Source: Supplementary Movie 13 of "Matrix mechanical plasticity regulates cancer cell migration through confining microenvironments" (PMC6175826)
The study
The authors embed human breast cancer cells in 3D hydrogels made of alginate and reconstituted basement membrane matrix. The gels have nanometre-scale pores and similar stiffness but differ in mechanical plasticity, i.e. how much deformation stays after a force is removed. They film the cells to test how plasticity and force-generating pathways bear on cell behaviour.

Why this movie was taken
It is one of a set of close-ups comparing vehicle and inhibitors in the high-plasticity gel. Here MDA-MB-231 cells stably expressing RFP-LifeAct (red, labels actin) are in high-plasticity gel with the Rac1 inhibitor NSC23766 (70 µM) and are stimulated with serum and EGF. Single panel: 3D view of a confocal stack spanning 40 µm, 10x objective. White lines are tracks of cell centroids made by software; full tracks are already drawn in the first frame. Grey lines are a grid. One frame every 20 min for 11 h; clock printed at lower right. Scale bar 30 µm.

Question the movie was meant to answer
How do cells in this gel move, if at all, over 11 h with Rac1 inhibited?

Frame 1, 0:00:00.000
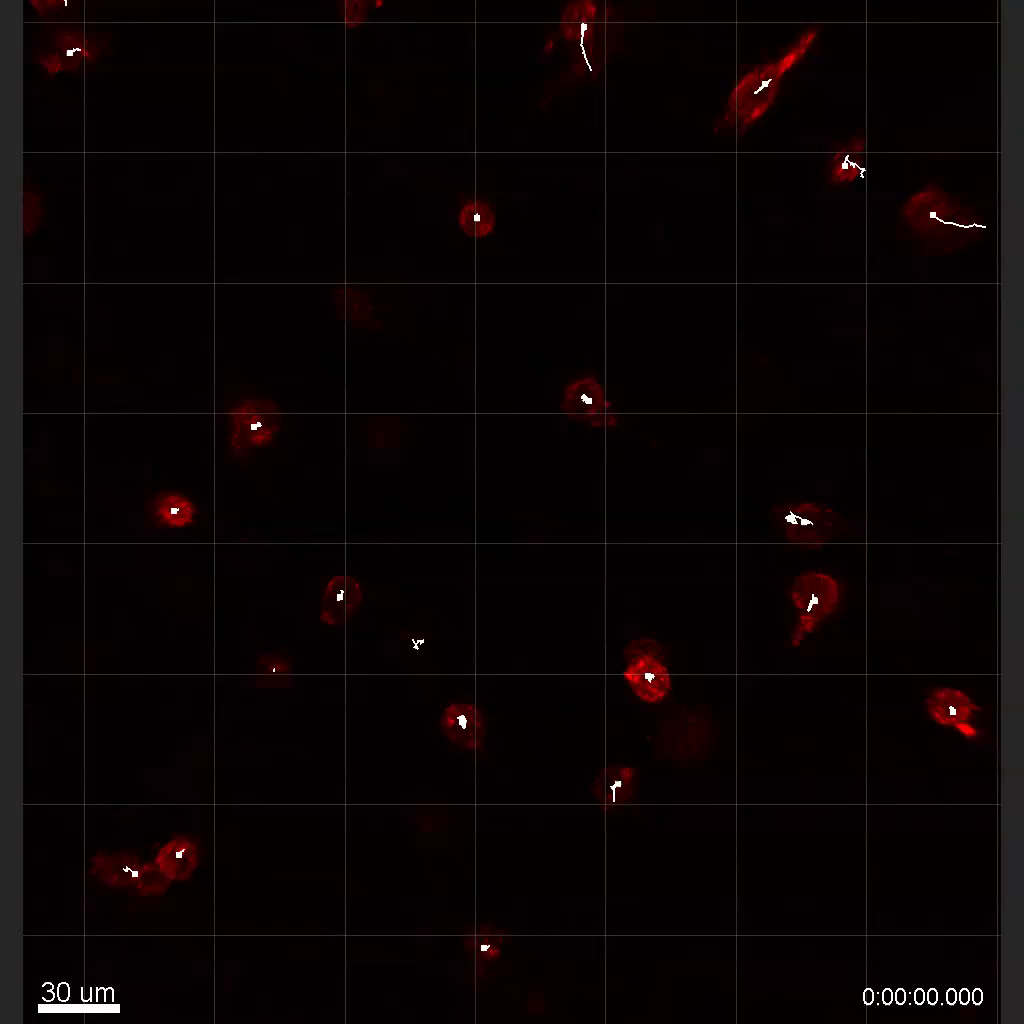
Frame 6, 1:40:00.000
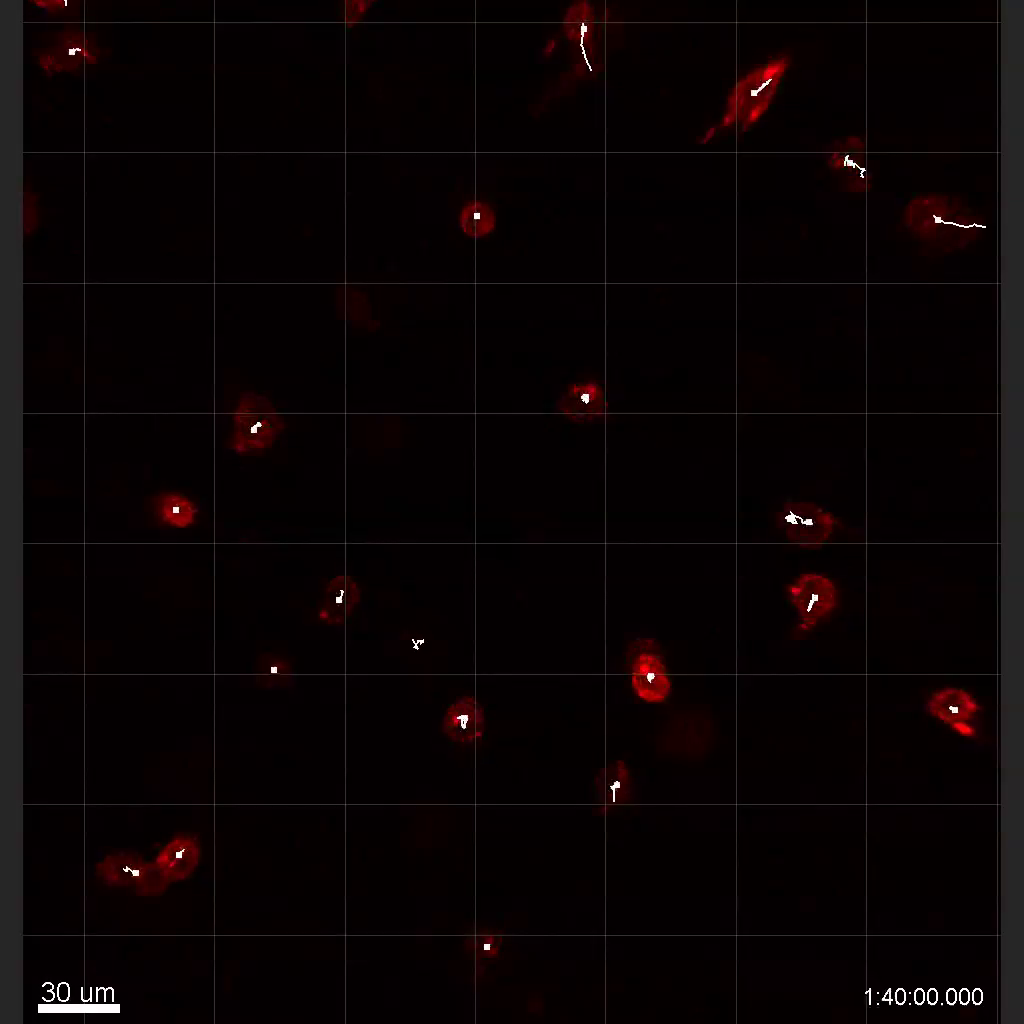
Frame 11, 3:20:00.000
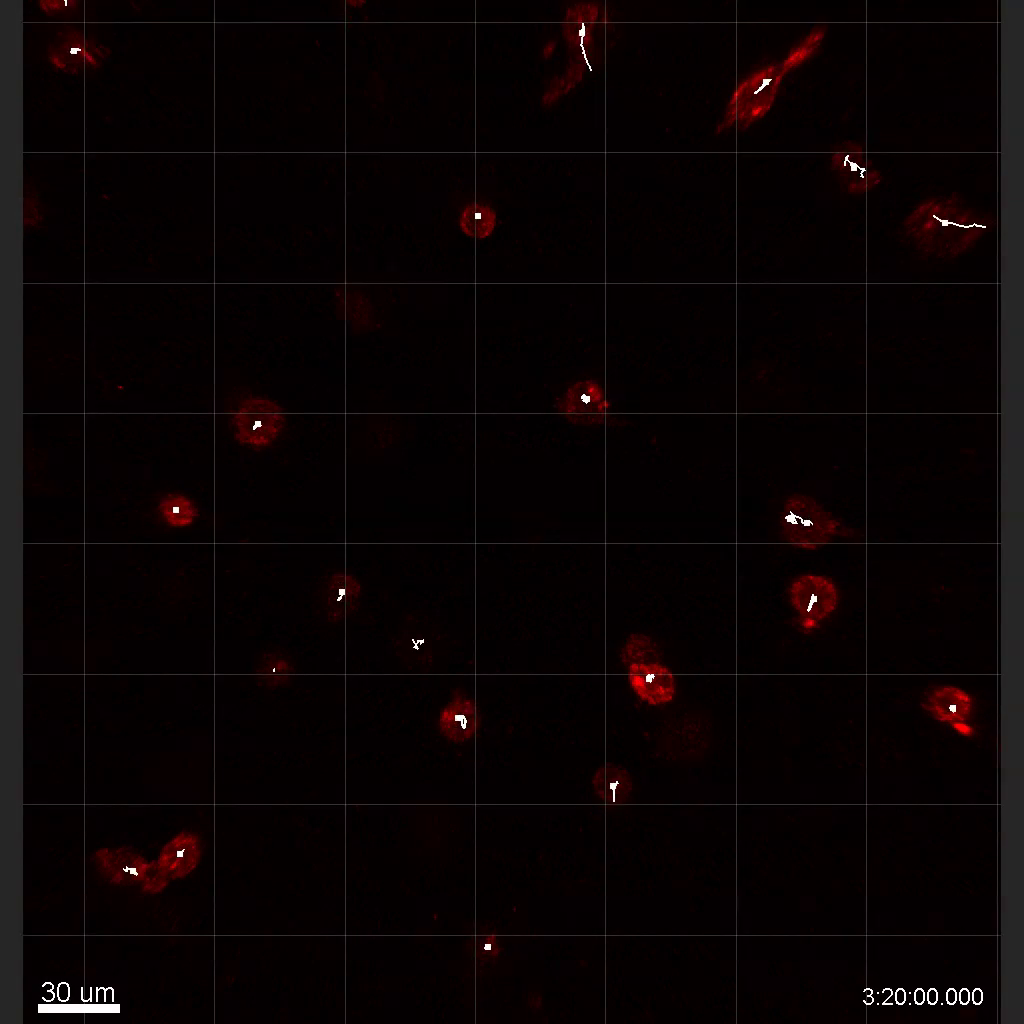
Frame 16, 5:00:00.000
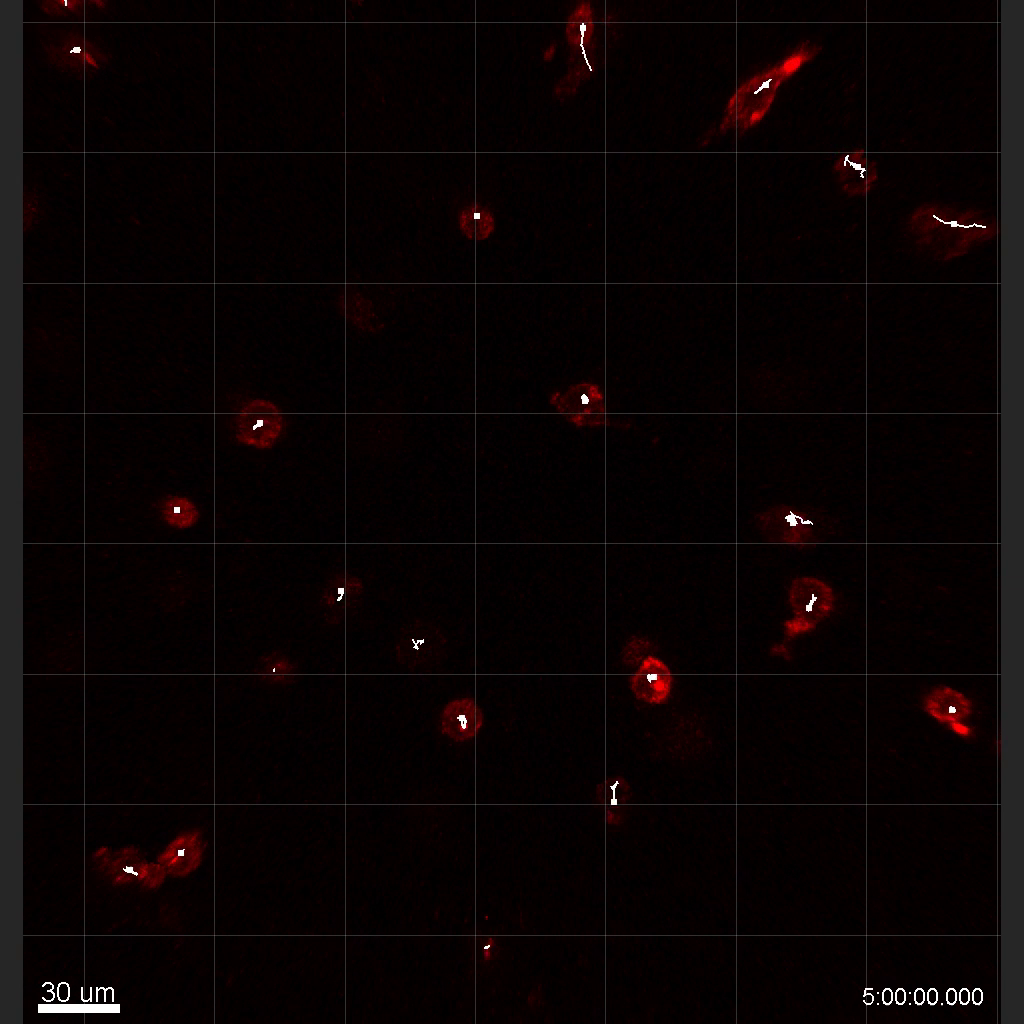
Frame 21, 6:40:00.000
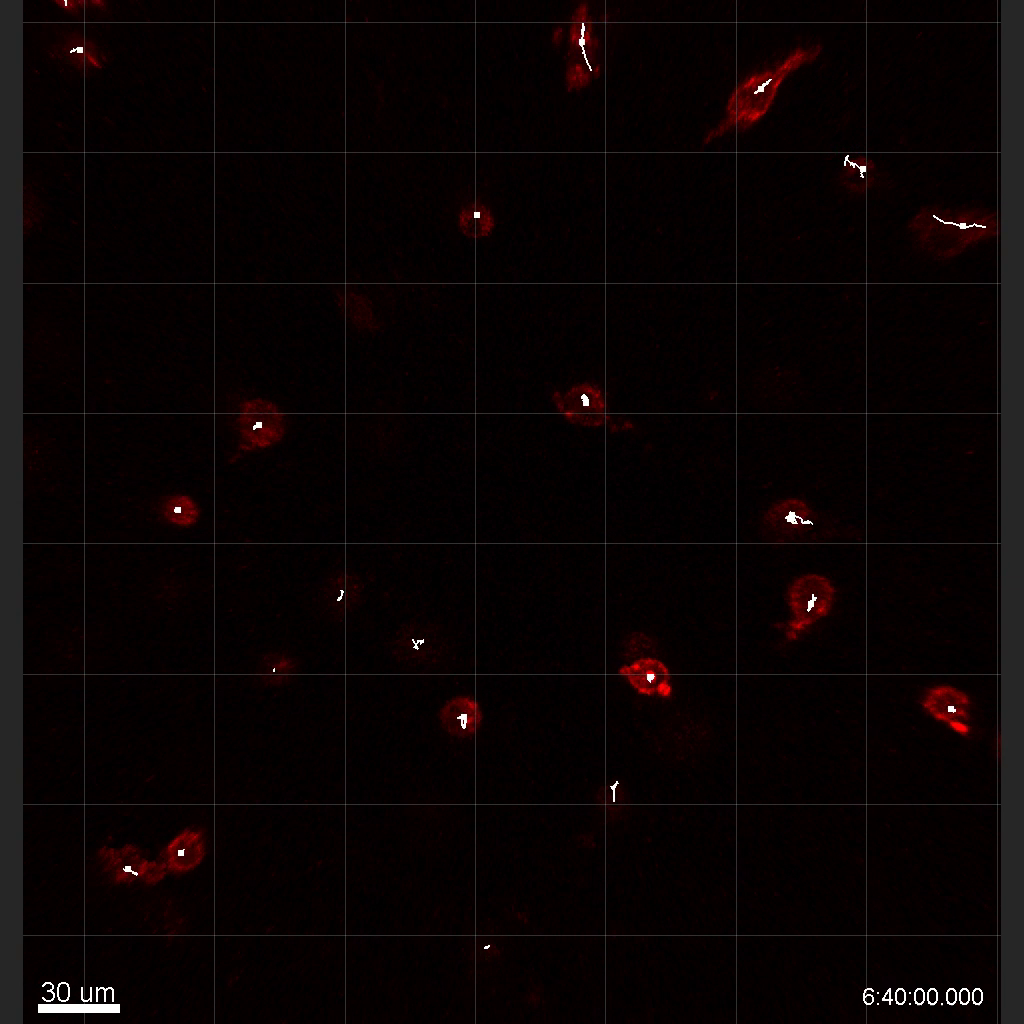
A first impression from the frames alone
A dense LifeAct stub lasts over 10 h beside an almost immobile cell, often separated from the cortex by a dark gap. Seen: the stub is among the brightest structures in the field at 0:00 and still there at 10:40. Its position beside the cell is nearly fixed, while processes on other cells extend and collapse within 20 min to a few hours. A dark gap often separates it from the cell ring, and it lies obliquely along the lower border instead of pointing straight out. Later (about 6:00) the neighbouring lower-left cortex also brightens. Known: protrusive actin normally turns over in minutes, so a structure stable for hours must be continually rebuilt or abnormally stabilised. Inference: it may be an invadopodium-like structure that cannot widen without Rac1-driven branching, a stalled protrusion wedged in the gel, a thin-necked bleb or a detached fragment. In some cells Rac1 activity has been linked to invadopodium disassembly, so inhibition could prolong its life. Stubs in one cell cannot establish that.

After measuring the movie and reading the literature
A bright actin knob stays beside one cell
Beside one breast cancer cell treated with a Rac1 inhibitor, a small, bright, actin-labelled knob keeps its place for nearly 11 hours and drifts slowly with the cell, but the movie cannot show whether it is attached or alive, and with one such cell nothing ties it to the drug.

What could not be shown comes first: whether the knob is attached, alive, an invadopodium, or affected by the drug. It is one knob on one cell, among 19 track markers in the first frame.

What is seen is solid. Beside a round, almost immobile cell at the right edge lies a dense LifeAct knob of about 6 x 2.5 um. It is present in 33 of 33 image frames (0:00-10:40), saturated on the display and always tilted alike. It is the steadiest bright feature of the movie. Clipping hides any turnover inside it.

The description needs two corrections. The knob is not fixed in the gel: knob and cell both shift by about 3 um with a separation of 25.7 +/- 1.0 px, while the field-median drift has the opposite sign. The 20-min steps are weaker evidence. Their correlation of 0.81 vertically and 0.45 horizontally falls to 0.58 and 0.21 after removing jitter shared by the field. The dark gap is a shallow dip well above background, but it is also lower than the summed blur of knob and cortex in all 33 frames. Overlap alone can fill it, so neither separation nor a bridge is resolved. The knob shortens by about 17% and dims by about 9% while the cell ring stays level.

The other movies cut both ways. An equally static knob appears in 0 of 4 assessable movies. Vehicle Movie 11 has a compact bright bud in 45 of 45 distinct frames over 3.6 h, so hour-long buds do not need the inhibitor; but that bud swings by 11.7 deg, against 1.5-3.5 deg for the knob over similar time. Movies 12 and 14 have long-lived, changeable sites; Movie 15 has none by the same search. One field per treatment cannot give a frequency.

The source paper reports actin-rich puncta and hour-long, oscillating, Rac1-dependent protrusions. Its NSC23766 plots cover migration, matrix displacement, circularity and speed, not protrusion lifetime. PMC5388532 cites longer invadopodium life after Rac1 silencing: a precedent, not a test.

My reading is a stalled actin-rich protrusion (about 45%), with an inert fragment or apoptotic body close behind (about 38%). Photobleaching recovery, a membrane dye at high resolution, cortactin/TKS5 staining, and knob lifetimes in water versus NSC23766 would decide.

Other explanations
1. Inert body beside or stuck to the cell (apoptotic body, fragment, aggregated LifeAct), about 38%. For: near-constant shape and angle, saturated brightness, slow shrinkage and dimming, valley explained by blur alone. Against: keeps its place with the cell while the field does not drift that way; but being glued on or shared local gel movement would do the same. 
2. Thin-necked stable bleb or uropod-like bud, about 8%. For: compact, constant side. Against: very dense label, no rounding or retraction; neck unresolved. 
3. Drug-prolonged invadopodium through blocked Rac1-driven disassembly, about 4%. For: precedent reported second-hand in PMC5388532. Against: n=1, onset not seen, the source paper finds these protrusions depend on Rac1. 
4. Separate object at another depth seen in projection, about 4%. For: depth unresolved, step correlation largely jitter. Against: constant offset over a shared 3-um shift. 
5. Display, compression or drift artefact, about 1%. Against: all frames, slow shift opposite to field-median drift. Clipping does inflate apparent constancy.

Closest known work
Nearest opened: PMC6175826 (source; passages and figures): same cells and gels, actin-rich puncta and hour-long protrusions. Differs: those oscillate, and no lifetime with NSC23766. Left as new: one non-oscillating knob for 10.7 h, of unproven identity. 
PMC5388532 (opened): reports Moshfegh 2014, where silencing Rac1, Trio or PAK1 greatly raised invadopodium lifetime and reduced invasion; its own p27-null fibroblasts have invadopodia of 65.9 vs 16.7 min. Same disassembly idea; differs in marker-defined invadopodia and cells; Moshfegh itself was not opened. 
PMC10006204 (opened): melanoma invadopodia, minutes to hours, slower migration meanwhile; different cells. 
PMC11496788 (search listing only): loss of a Rac1 GAP increases invadopodia, the opposite direction. 
PMC13364714 (search listing only): stable leader blebs in melanoma.

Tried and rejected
First crop missed the cell (not used). Phase correlation failed on a library argument; template matching replaced it, reliable for the knob cell but at the search limit or poorly correlated for many others. Fixed-window drift check gave empty windows; redone with automatic objects and frame-to-frame steps of ten objects. Withdrawn after a check: my claims that the gap signal favours a bridge and that the raw step correlation shows attachment. Also rejected: the knob as fixed in the gel, the gap as proof of separation, and long life as evidence of a Rac1 effect. The vehicle bud is a relative, not a match. The blur-sum test is approximate, since the knob is oblique and clipped.

